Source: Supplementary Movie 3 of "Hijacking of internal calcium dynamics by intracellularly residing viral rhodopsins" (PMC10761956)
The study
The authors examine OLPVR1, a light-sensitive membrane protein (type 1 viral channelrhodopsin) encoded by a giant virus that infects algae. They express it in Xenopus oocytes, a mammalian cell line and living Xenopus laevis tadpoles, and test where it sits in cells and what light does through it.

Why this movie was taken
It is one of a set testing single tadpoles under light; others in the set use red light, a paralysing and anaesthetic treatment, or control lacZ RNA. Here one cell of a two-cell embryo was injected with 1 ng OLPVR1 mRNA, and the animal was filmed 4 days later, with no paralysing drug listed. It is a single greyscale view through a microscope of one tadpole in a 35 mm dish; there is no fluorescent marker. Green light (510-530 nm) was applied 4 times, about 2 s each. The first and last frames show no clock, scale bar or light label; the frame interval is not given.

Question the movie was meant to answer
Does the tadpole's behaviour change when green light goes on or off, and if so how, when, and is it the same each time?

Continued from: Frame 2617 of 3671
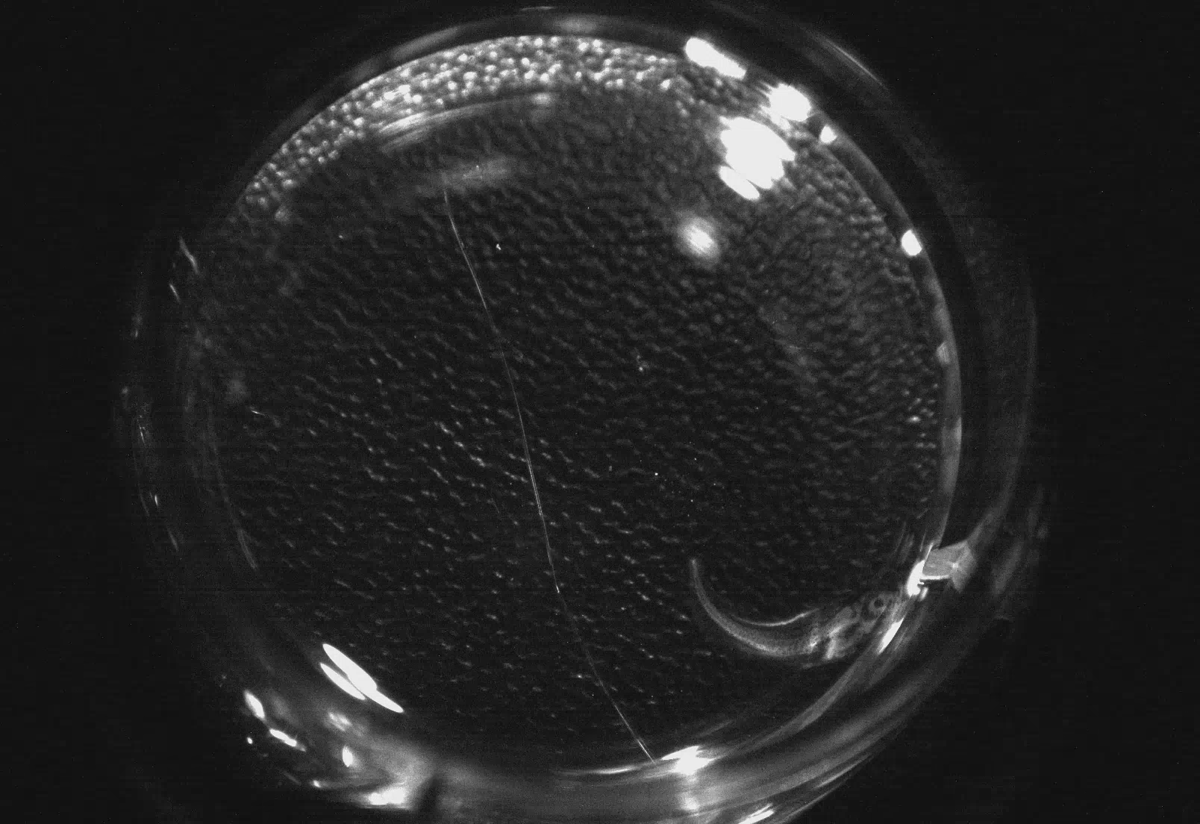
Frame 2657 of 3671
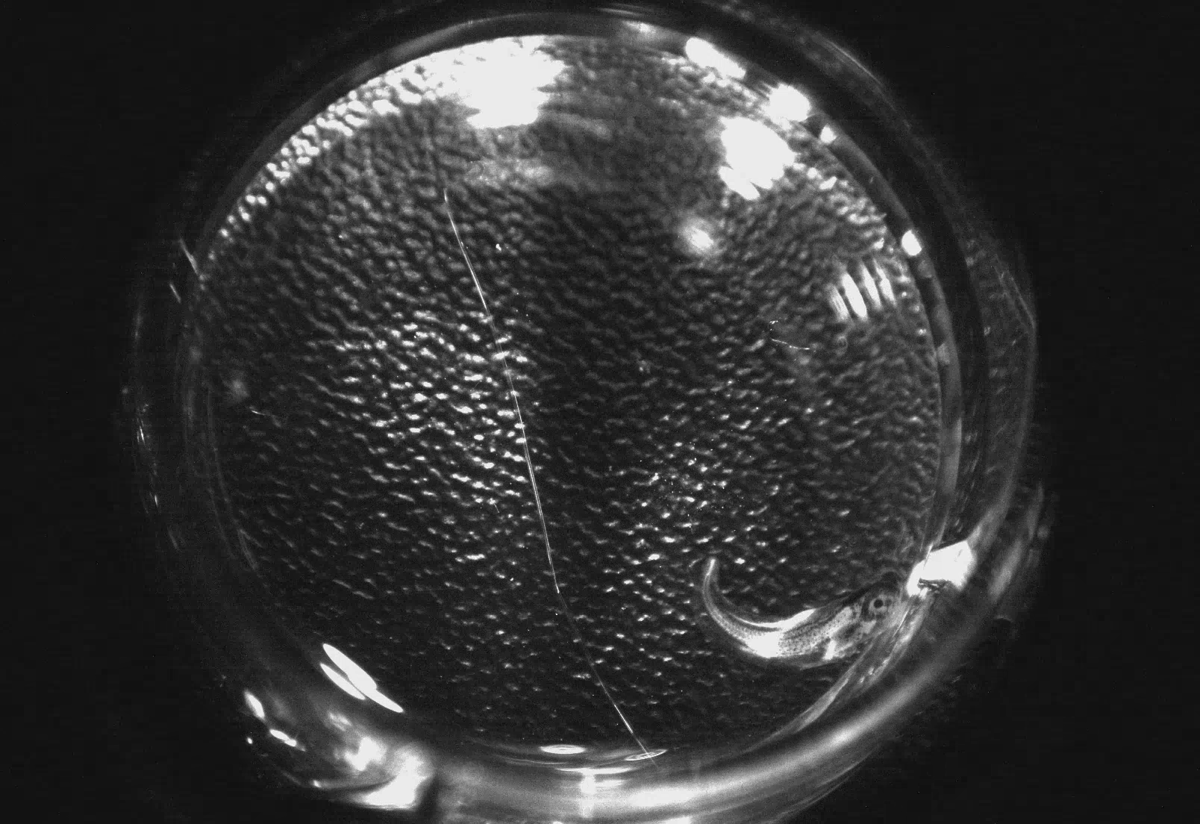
The tadpole is beginning a fourth curl, toward the same concave side as before, from a settled posture. Full light reaches it between frames 2617 and 2624. The tail keeps its place through about 2637, shifts barely at 2644, and by 2657 its tip has clearly moved inward and started to hook, while the eye and head stay at the wall. No opposite bend appears.

The delay, roughly 13-40 frames, overlaps the second and third trials. Such a repeatable still phase suggests that light starts a process that must build to threshold before the concave-side muscle shortens, probably OLPVR1-driven depolarisation or rising calcium in muscle or motor neurons. The tip moves most, but small bends along the trunk add up there, so this does not show that contraction starts in the tail.

The response has not yet lost its direction with repetition; its final strength is still unknown. Native light sensing still cannot be excluded from this animal alone.

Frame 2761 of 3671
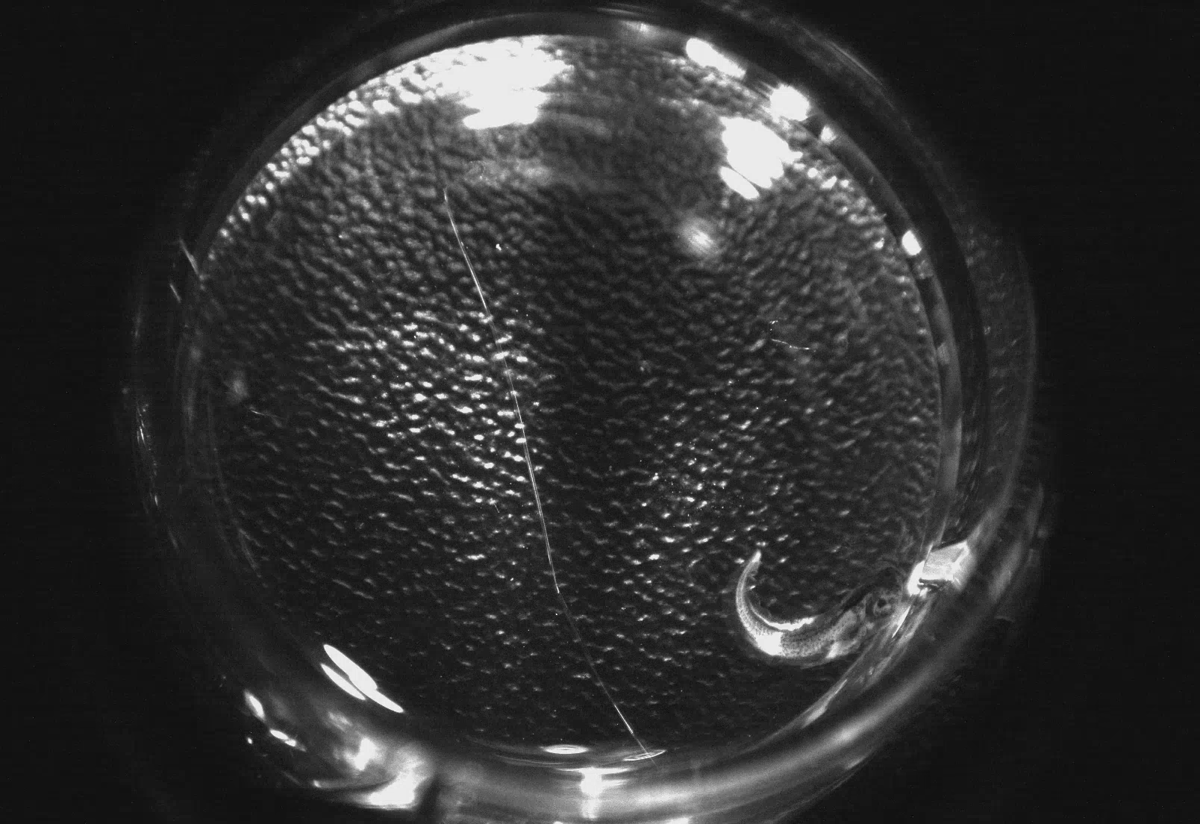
The tadpole holds and slowly deepens its fourth curl, then snaps it tighter while the light is still on. From frame 2657 to 2745 its tail creeps toward the concave side and the eye stays fixed, so contraction slightly outpaces relaxation. The second and third curls loosened at this stage, so fading OLPVR1 current or calcium re-uptake need not always dominate. By 2752 the tail has whipped inward, with the fin folding on the concave side and the head shifting. By 2759 it has partly sprung back.

This brief twitch resembles the snap in the third exposure but comes about 125 frames after full light rather than about 45. The twitch is therefore not locked to light onset. The beam wavers at this time but is no dimmer at the twitch than it was earlier in the same exposure, so light-off is an unlikely trigger. A process that wanders to threshold fits better: motor neurons or fibres held slightly depolarised, or under rising calcium, that occasionally fire together. No bend to the opposite side appears.

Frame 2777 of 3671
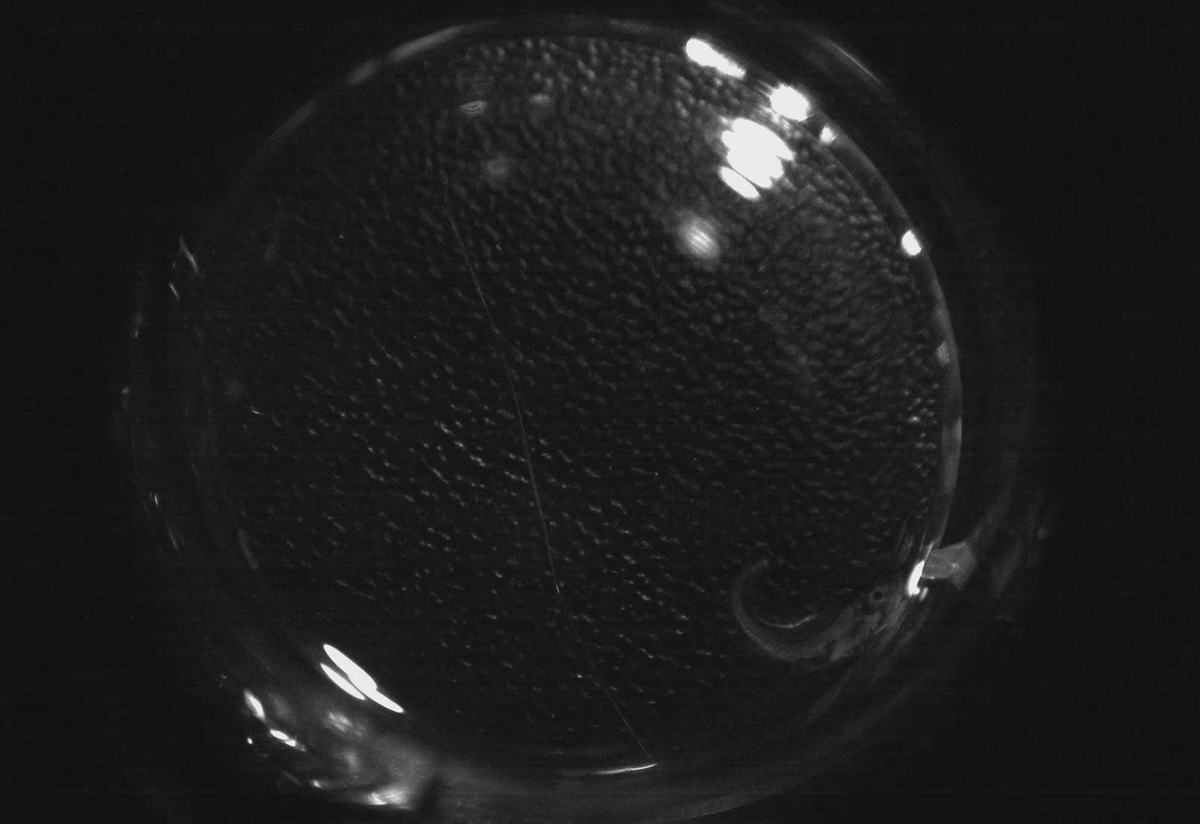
The tadpole curls again just before the main light goes, then holds the bend in near-darkness. After the partial release from its twitch, the tail hooks inward once more by 2766, and the head shifts slightly along the wall. The main beam drops away between 2766 and 2773, yet the tail keeps the same curve through 2777.

Two inward movements within about fifteen frames look like repeated bursts of motor drive rather than one smooth contraction. Both precede the loss of the main light, so neither is evidence for a native "off" response, although wavering of the beam could have prompted them. The hold suggests that tension again outlasts most of the light, presumably downstream of OLPVR1, though a glint on the wall by the head may mean some beam edge remains. Full exposure lasted roughly 145 frames, similar to the third.

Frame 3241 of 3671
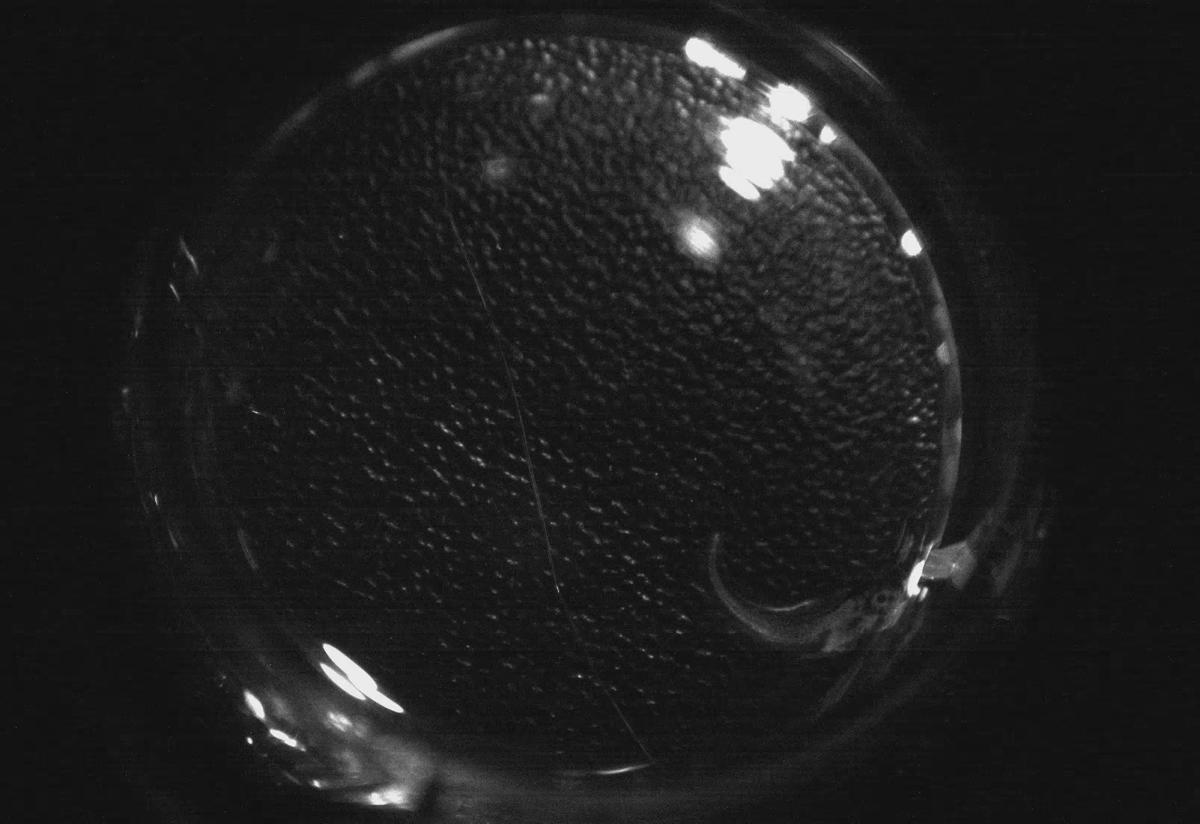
The tadpole jolts in the dark after the fourth exposure, stays restless, and only then uncurls. It holds its hook to about frame 2787. At 2794 the whole body snaps tighter, pulling the head back toward the tail and folding the fin. By 2801 the tail has reopened, and at 2808-2815 the head swings away from the wall before returning. For about 300 frames the tail tip then flicks in and out, furthest inward around 2962-2976 and outward around 2990-3011, while the head stays displaced along the wall. By about 3110 it is quiet, and it lies in a wide C by 3241.

This repeats the sequence after the first pulse: a strong same-side jolt some 25-40 frames after the main light goes, then a long agitated spell. Movements this quick and reversible imply active bursts of motor drive, not muscle calcium merely clearing. An off-response from the pineal eye or rebound in motor circuits could add to it, but the jolt is late and was not caught after the third pulse. Smooth opening once the flicks stop fits passive recoil. Repetition has not abolished the response, and recovery argues against damage or contracture. The trunk never bends to the opposite side in these frames.

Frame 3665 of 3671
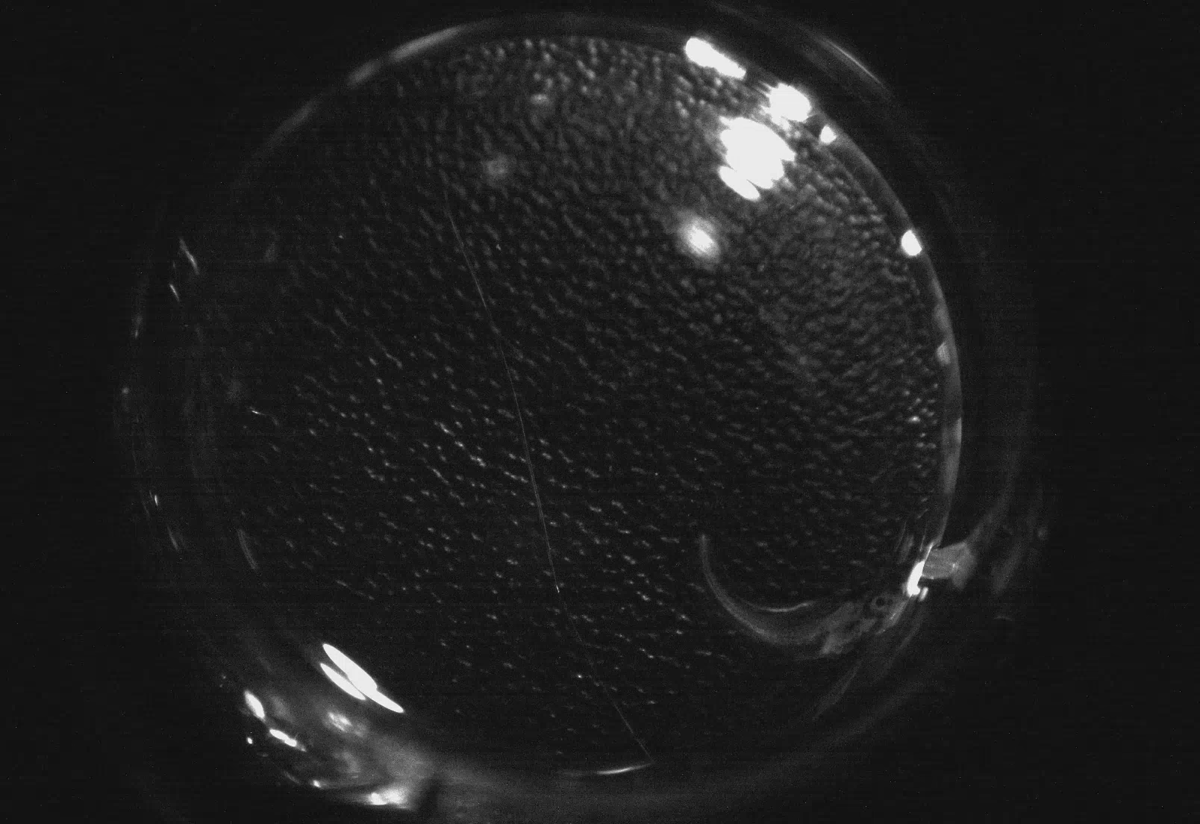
The tadpole finishes relaxing from its fourth curl and rests in a wide C in the dark, with no swimming bout and no spontaneous curl. Its tail tip creeps a little further outward from frame 3241 to 3665, fastest at first and barely moving by the end, while the head stays at the wall. That slowing approach resembles passive elastic recoil as residual tension in the concave-side muscle fades, although a slight roll or drift of the body could contribute.

This third quiet spell completes the pattern. Each of four light exposures brought a delayed flexion toward the same side that outlasted the light. Sudden twitches and a restless period in the dark came on top of it, with variable timing and strength. The animal was still only before the first light and after each restless period had run down. One-sided OLPVR1 probably drives the flexion by depolarising neurons or muscle, or by raising muscle calcium, and the twitches imply that nerve circuits or muscle spikes join in. Without paralysis, this movie cannot tell nerve from muscle as the site of action, and excluding the tadpole's own photoreceptors still depends on the lacZ controls.

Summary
A tadpole's trunk bends when muscle blocks on one side shorten, normally because motor neurons excite them and calcium rises in the fibres. OLPVR1, probably enriched on one side by the single-cell injection, could let light depolarise neurons or muscle, or release calcium inside muscle; other work reports store release and tadpole muscle contraction [PMC13582892]. The tadpole began in a resting C against the dish wall and stayed still into the first exposure (full light from frames 240-246). From about 281 it curled further toward its concave side. Exposures from about 962-972, 1856-1868 and 2617-2626 each brought a flexion the same way, visible by about 988, 1877 and 2647. Sudden twitches rode on this smooth bend: in the light at 1905-1912 and 2752, and in the dark at 379 and 2794. After each exposure the animal stayed restless, for about 350 frames after the first, only some 70 after the second, and 200-340 after the third and fourth. Then it uncurled smoothly and lay quiet. It never left the wall or bent to the opposite side in the frames examined, though fast beats could be missed.

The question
Largely answered for timing. Light onset changed behaviour in all four trials: after roughly 10-35 frames the tail curled toward the same side. Size and course varied, and full exposures were unequal (about 90, 235, 140 and 145 frames). Light-off did not stop the behaviour. The curl tightened further in the dark after the first and second pulses, strong jolts followed the first and fourth, and flicking continued until about 720, 1280, 2230 and 3100. So the response is tail flicking and twitching on top of a held bend, repeatable in direction but not in detail. If filming matched the lacZ movie (about 48 frames per second if its light lasted 35 s), the delays are roughly 0.2-0.7 s; that is a guess. This movie alone does not show that OLPVR1 or green is required. In the companion movies a lacZ tadpole kept still through and after prolonged green light, though it had moved earlier in the dark, and an OLPVR1 tadpole held its posture under red light. Each is one animal.

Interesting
First, two kinds of contraction appear: a smooth bend that builds and holds, and abrupt twitches at no fixed time after onset. In the companion movie with tubocurarine and tricaine, light gives one smooth tail bend, held in the light and released as it leaves, with no twitching afterwards. That suggests the smooth bend arises in muscle itself, and that the twitches need nerve transmission. I am confident of the two forms, moderately of the cause. Muscle calcium imaging and motor-nerve recording in one animal, with and without blocker, would test it.

Second, activity outlasts the light by hundreds of frames, far longer than a channel should stay open. Motor circuits that keep firing, pineal excitation on dimming (70-110 ms to swimming in hatchlings [PMC9810627]) or slow calcium clearance could contribute. The late jolts and the still lacZ animal make a native off-response alone unlikely. Removing the pineal and eyes would help decide.

Third, all curls went to one side. One-sided expression is an attractive explanation, but the starting C and the wall could bias direction. I am confident of the direction, only moderately of the explanation. A lineage tracer, with left or right cells targeted and straight, centred tadpoles, would show whether the curl follows the injected side.

